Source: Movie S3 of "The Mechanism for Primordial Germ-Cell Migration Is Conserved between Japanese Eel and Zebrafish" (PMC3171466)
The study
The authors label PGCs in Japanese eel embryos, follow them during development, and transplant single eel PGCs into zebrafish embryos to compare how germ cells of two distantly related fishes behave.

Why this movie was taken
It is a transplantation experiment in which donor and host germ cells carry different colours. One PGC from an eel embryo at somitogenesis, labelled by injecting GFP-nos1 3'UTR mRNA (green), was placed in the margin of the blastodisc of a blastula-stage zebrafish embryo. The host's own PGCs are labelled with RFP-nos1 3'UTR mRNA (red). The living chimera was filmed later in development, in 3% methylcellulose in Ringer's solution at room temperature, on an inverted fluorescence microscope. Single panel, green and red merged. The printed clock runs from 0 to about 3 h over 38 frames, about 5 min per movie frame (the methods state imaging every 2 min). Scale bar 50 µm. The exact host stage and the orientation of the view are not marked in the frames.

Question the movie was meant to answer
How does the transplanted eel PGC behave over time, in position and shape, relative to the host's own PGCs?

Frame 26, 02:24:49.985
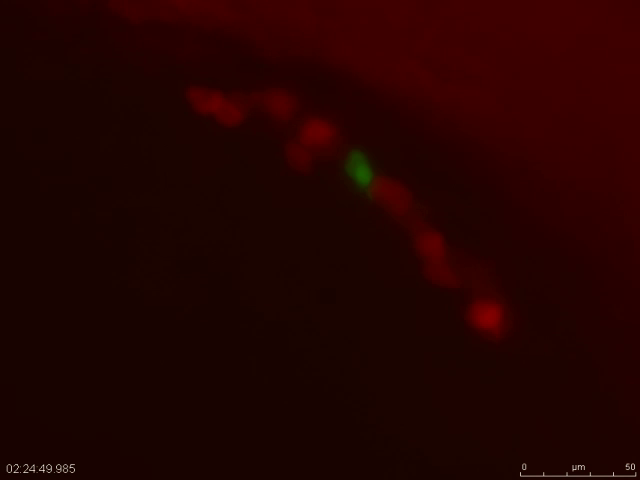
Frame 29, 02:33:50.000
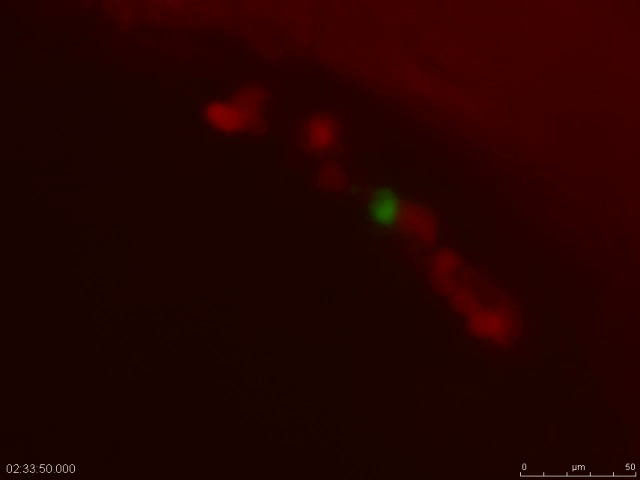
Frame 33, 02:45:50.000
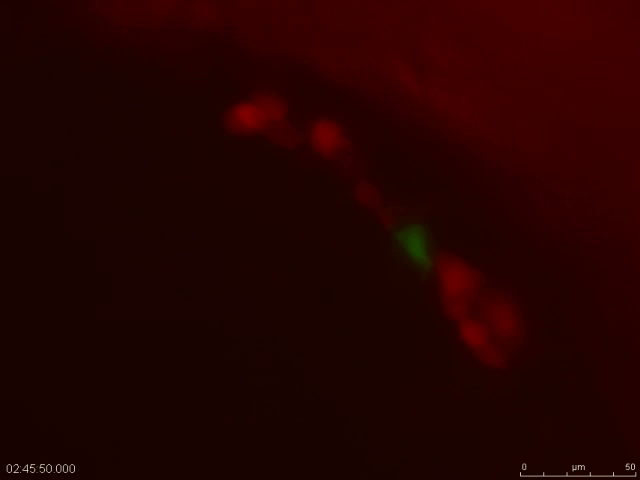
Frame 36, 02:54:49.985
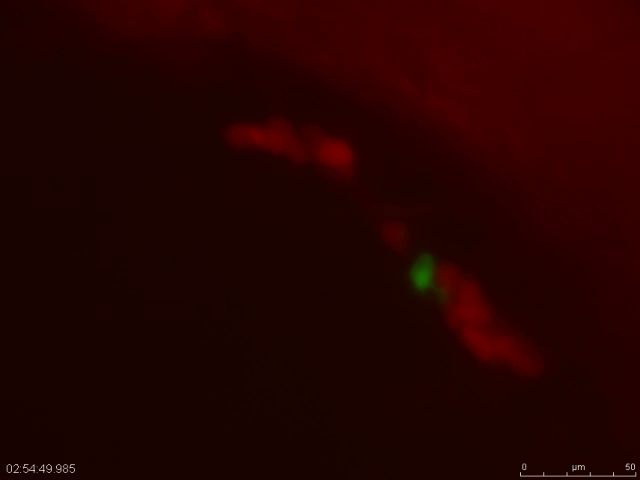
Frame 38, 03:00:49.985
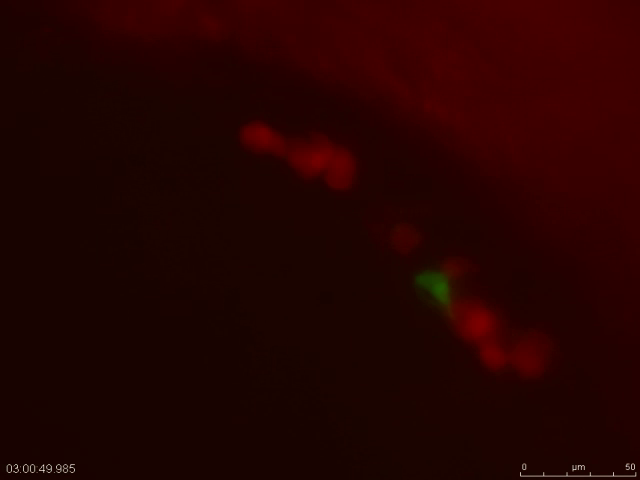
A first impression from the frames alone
Cross-species train: one host PGC follows the eel PGC at nearly constant spacing for about 30 min. Seen: while the eel cell moves tens of µm, the centre of the dim host behind it stays roughly 20-30 µm away (my estimate from the contact sheets), and the host ahead is usually some 20-25 µm away. The follower extends a thin strand toward the eel cell's rear (frame 33), then fills it. A brighter host behind them stays almost still from frame 26 to 32. Inference: regular spacing with one cell left behind suggests following by contact, by a trace left by the eel cell, or by spacing through local repulsion. Independent reading of one gradient or partial late drift could also keep spacing steady.

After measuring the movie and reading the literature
Eel and zebrafish germ cells share one route
In one embryo, one zebrafish germ cell travelled about 50 µm behind a transplanted eel germ cell, but overall their spacing was no steadier than in two of three zebrafish-only pairs, so following is not shown.

The deciding test for following, removing one partner, cannot be done on a finished movie. What follows rests on one eel cell and one follower in one embryo.

An eel germ cell placed in a zebrafish embryo joins a stream of zebrafish germ cells moving toward the future gonad. The first reader saw a dim host cell apparently following it at constant spacing.

The co-travel is real. In frames 28-38 (30 min) the eel cell moved 47 µm and the dim host 50; tissue drift was about 4. A bright host that began equally near moved 2 µm while the pair moved 31. The strand is real too: in frames 33-34 the gap fell to about 3 µm, then reopened to 7-10. The eel cell also trailed a small green bead toward the host in frames 28-30; the eel cell of Movie S2, filmed without visible host cells, trails one as well.

Constant spacing is not confirmed. It ran from 21.5 to 30.3 µm, in two plateaus joined by a jump.

Nor is it clearly special. Its coefficient of variation, 0.14, is matched by two of three zebrafish-only pairs (0.14, 0.13; the third 0.19). In windows of equal length the median, 0.132, lies among theirs (0.101, 0.133, 0.199). Shuffling the host's own steps gave equal steadiness in about a quarter of trials, and there was no leader-lag.

Some measurements point the other way. The eel pair's best six-frame window (0.049) is steadier than any zebrafish-only window (0.076 at best), and in frames 28-38 it is the steadiest of four pairs. Hosts used the corridor before the eel cell did, but only one of two converged on its line; the other moved away. With ten to twelve steps, moderate coupling would be missed.

The simplest reading is a broad shared route with several cells moving at similar speed, each starting at its own time. This cause is inferred. It fits reviews that describe zebrafish germ cells as single cells guided by a chemokine along their path, and later-stage work in which germ cells touch for long times and can then part. The source paper already states, and shows in Figure 3B, that the eel cell clusters and migrates with host cells. What is left as new is a description of one pair.

Neither other movie shows both species' germ cells, so repetition is untested.

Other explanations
Following by contact (about 18%; deciding test, ablation, not possible). For: near-closure in frames 33-34, the eel bead in the gap in frames 28-30, steady plateaus, and the follower's next step correlating with spacing (r=0.61). Against: shuffled tracks give r=0.47 on average and reach 0.61 in 19% of trials; the labelled bodies stay 11-15 µm apart while both travel in frames 26-31, and the gap reopens after near-contact. Thin unlabelled processes cannot be excluded.

Trace left by the eel cell (about 5%). For: the follower lies 2.7-6.6 µm from earlier eel positions in 7 of 7 frames, 32-38. Against: it was 9-10 µm off that path through frame 31 while already travelling; one host converged on the line before the eel cell used it.

Spacing by local repulsion (about 5%). For: the follower keeps at least 21 µm centre to centre. Against: edges come within 3 µm and hosts ahead pile into contact.

Tissue or stage drift (about 4%). For: tissue moves about 4 µm in frames 28-38. Against: too small for 45-50 µm, and the bright host moves 2.2 µm in frames 26-32. Motion of deeper tissue was not measured.

Identity swap of the dim host (about 3%). For: jumps of 11-13 µm at steps 31-32 and 33-34. Against: its brightness stays at 30-41 grey levels and one red body is seen each time.

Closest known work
Nearest: PMC3171466 (source; passages, Figs 2-4 and Tables 2-3 opened). Same embryo and same joint migration. Left as new: only the description of one host cell's spacing, a near-contact and a trailing bead, without a shown cause.

PMC8260996 (review, passages opened): treats zebrafish PGCs as a model of guided single-cell migration; Cxcl12a comes from cells along the path. Same: a common guided route. Differs: no mixed-species pair, and no following in the passages read.

PMC4837475 (Paksa 2016, passages opened): PGC-PGC contacts last 109 min, PGC-gut 34 min; PGCs can move away from each other after contact. Same: contact then separation. Differs: later stage at the gonad, zebrafish only.

PMC12967139 (passages opened): PGC slowing is similar in clusters and dispersed single cells. Later stage.

PMC9129880 and PMC4893160 (search entries only, a check, not opened): leader-follower chains in trunk neural crest, with leader ablation in the second; not germ cells.

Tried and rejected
Lagged step correlation: symmetric. Step-shuffle test of steadiness: 24% and 29%. Spacing-dependent catch-up: r=0.61, shuffle mean 0.47, reached in 19%; mostly regression to the mean. Drift as cause: about 4 µm. Length-matched windows: medians do not single out the eel pair, its best window does; choosing the best window is selective. One exact shared track: rejected, since 1 of 2 earlier hosts diverged. Repeated frames: none. Focus: no lasting jump in eel edge sharpness. Two searches for germ cells moving in chains or following found no match in the entries returned.
Limits: host control pairs partly merge and were seeded by eye; windows differ in length and net travel (14-33 µm per cell); host ahead uncertain after frame 32.

